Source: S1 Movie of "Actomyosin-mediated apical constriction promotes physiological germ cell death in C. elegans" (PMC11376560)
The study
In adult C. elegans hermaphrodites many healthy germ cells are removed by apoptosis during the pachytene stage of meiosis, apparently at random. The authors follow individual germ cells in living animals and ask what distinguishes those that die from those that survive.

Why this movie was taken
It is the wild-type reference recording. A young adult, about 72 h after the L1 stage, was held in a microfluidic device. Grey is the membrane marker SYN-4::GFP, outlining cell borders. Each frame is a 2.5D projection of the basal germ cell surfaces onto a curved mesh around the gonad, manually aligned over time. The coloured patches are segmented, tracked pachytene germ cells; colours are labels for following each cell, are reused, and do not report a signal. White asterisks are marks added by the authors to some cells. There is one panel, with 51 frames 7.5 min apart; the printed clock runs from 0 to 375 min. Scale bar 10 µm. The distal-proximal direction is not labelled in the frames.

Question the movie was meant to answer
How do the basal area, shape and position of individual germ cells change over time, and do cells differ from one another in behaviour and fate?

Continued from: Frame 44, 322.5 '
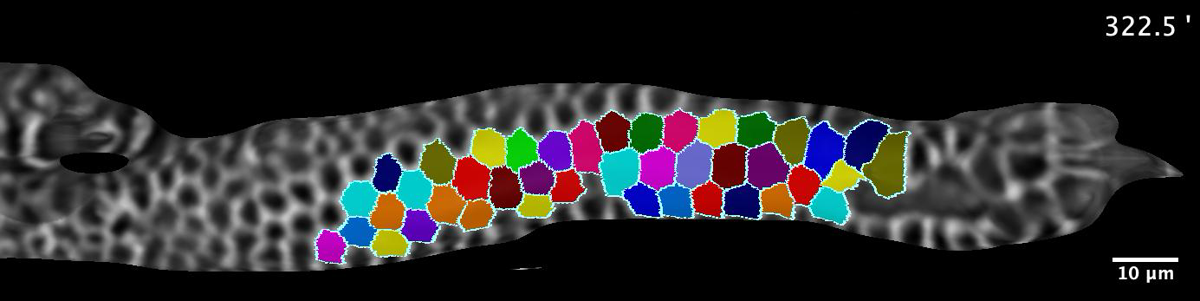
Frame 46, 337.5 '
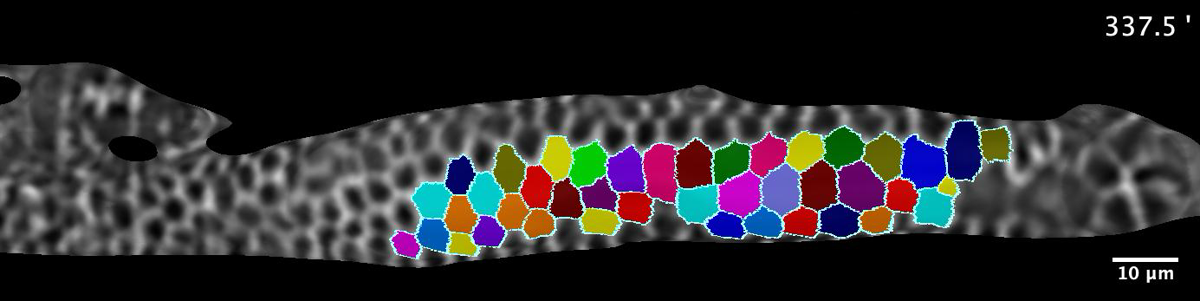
The germline loses no tracked compartment, but the small upper proximal cell, my death candidate from 315 min, collapses. It falls to about a third of its 322.5 min basal area by 330 min and is only about 2.5 µm across at 337.5 min. The drop occurs as the tissue relaxes and the lower row opens into fuller polygons, and its lower neighbours hold their size, so compression explains it poorly. Loss of cytoplasm through its bridge before apoptosis is now more likely, although basal narrowing alone remains possible.

The terminal upper compartment also loses about three quarters of its area by 330 min, where it meets the projection's edge, and withdraws from the collapsing cell. It regains only part by 337.5 min with tissue exposed beyond it, so edge truncation alone is unlikely; displacement or an altered segmentation border remains possible.

Farther distally, the row slides proximally in order and the lower cells flatten again by 337.5 min, as before. The small upper distal-edge cell persists.

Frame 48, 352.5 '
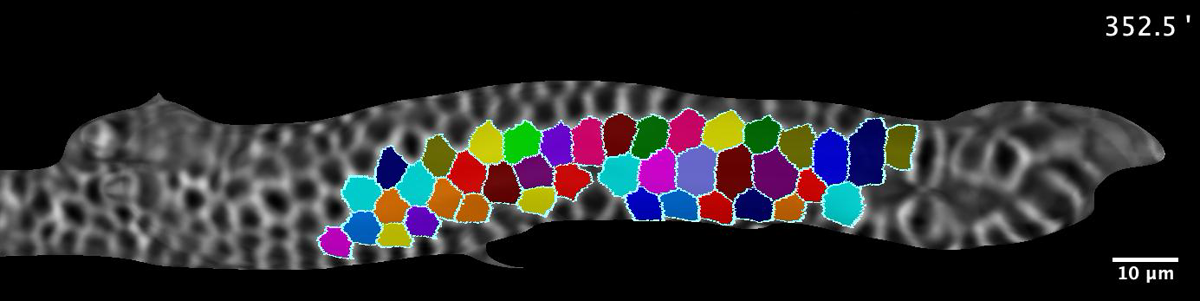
The germline loses its clearest death candidate. The small upper proximal compartment, about 2.5 µm across at 337.5 min, stays that small at 345 min while the tissue is slightly relaxed, then has no outline at 352.5 min. The lower terminal cell and the large upper cells that flanked it now meet where it lay, so its basal place closes within one interval. After an earlier step down near 217.5 min, its final shrinkage took about 45 min, from about 21 µm² at 300 min to 4 µm². This fits volume loss through the rachis bridge followed by apoptosis and removal by the sheath. No corpse is visible, however, and a compartment this small could also fall below what can be segmented.

The upper terminal compartment instead re-expands by 345 min and regains broad contact with its neighbour, so its earlier drop was reversible. The other tracked cells persist, including the small distal-edge cell. The row slides distally in order and shortens from about 97 to 91 µm in the last interval, again movement or realignment with mild strain.

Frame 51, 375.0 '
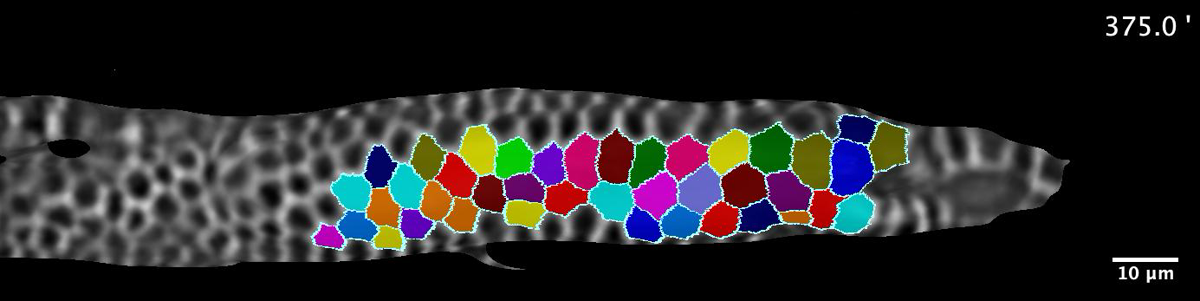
The germline ends the recording without losing another tracked compartment, but one lower proximal cell, two places distal to the terminal cell, shrinks to roughly half its 352.5 min basal area. It holds about 13 µm² until 360 min, already half its early size, flattens by 367.5 min and becomes a thin sliver of 6 µm² by 375 min, as the row lengthens to about 95 µm and returns to 91 µm. Its proximal neighbour, which had itself fallen to about 12 µm², enlarges to 18 µm² as it shrinks, so basal surface may be redistributed between them. Loss of cytoplasm through the rachis bridge is possible, but its distal lower neighbour also flattens, so rotation or foreshortening probably contributes.

The upper penultimate compartment loses more than half its area and lies near the projected edge, while its distal neighbour now reaches the terminal cell. Displacement around the tube is as likely as volume loss.

These fates remain open. Overall, brief basal dips reversed, whereas the starred compartments shrank well below their early size and stayed there for 45 min or more before disappearing. That pattern fits volume loss before apoptosis, but basal area alone cannot prove either.

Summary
Pachytene germ cells are compartments of a syncytium, open to the rachis through bridges, so volume can pass between them. The tissue was repeatedly compressed and released, most sharply at 165 min, and cell width followed row length, so most basal dips were shared strain and reversed. Body movement or sheath contraction probably drove this.

Against that background, all seven starred cells shrank and vanished, by 135, 172.5, 232.5, 262.5, 270, 300 and 352.5 min. Each ended with 45–112 min spent below 60% of its early basal area and was last seen at 14–40% of it. Where six of them vanished, only diffuse membrane signal remained at first; the seventh site was closed by neighbours. Two unstarred terminal cells also left tracking, by 45 and 262.5 min, but outlined compartments still occupied their places, so they were probably just untracked. The asterisks therefore probably mark cells that die.

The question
Largely answered for area and fate. Starred cells were not consistently small at the start: most were as large as their neighbours or larger. Sustained loss from a cell's own early size separates fates better than small size: the oval was always small, kept its size and survived. Among survivors, only two lower proximal cells were below 60% for over 15 min, both late, and their fate is open. Cell order largely persisted; most survivor contacts at 0 min remain at 375 min. In the paper's *ced-3(lf)* recording, no cell that could be followed stayed below 60% for more than one frame, though several distal-edge cells left tracking near full size, so disappearance alone is not death. Basal area cannot establish volume loss, and no identifiable corpse or caspase signal is visible. One animal per genotype cannot show why particular cells shrink.

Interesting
1. Five starred cells form a contiguous lower proximal run, vanishing broadly from the proximal end inward, but the middle one outlasts the rest. Loss may follow meiotic stage, or one loss may affect the next; selection of tracked cells may bias it. Test spatial statistics across many gonads, and ablate single cells.

2. Shrinkage seems to pass a point of no return: no starred cell recovered from its final spell below 60%. From other work, a hydraulic instability amplifies volume differences, and cells still shrink in *ced-3(RNAi)* gonads [PMC8548275], whereas the *ced-3(lf)* recording here shows no sustained shrinkage. Dying cells elsewhere look normal until loss of cytoplasm through the open bridge shrinks them in minutes [PMC6053125], faster than most declines here. So the slow phase may precede caspase commitment, or low caspase activity may help drive it. Confidence is low to moderate. Measure 3D volume, bridge diameter and caspase activity together in both genotypes.

3. Some proximal upper survivors grow as lower cells vanish; one nearly doubles, from about 20 to 38 µm². They may spread passively, rotate into view or receive rachis cytoplasm. Spreading is moderately supported, uptake only speculative. Photoconvert cytoplasm in a shrinking cell and follow it, alongside neighbour volumes.

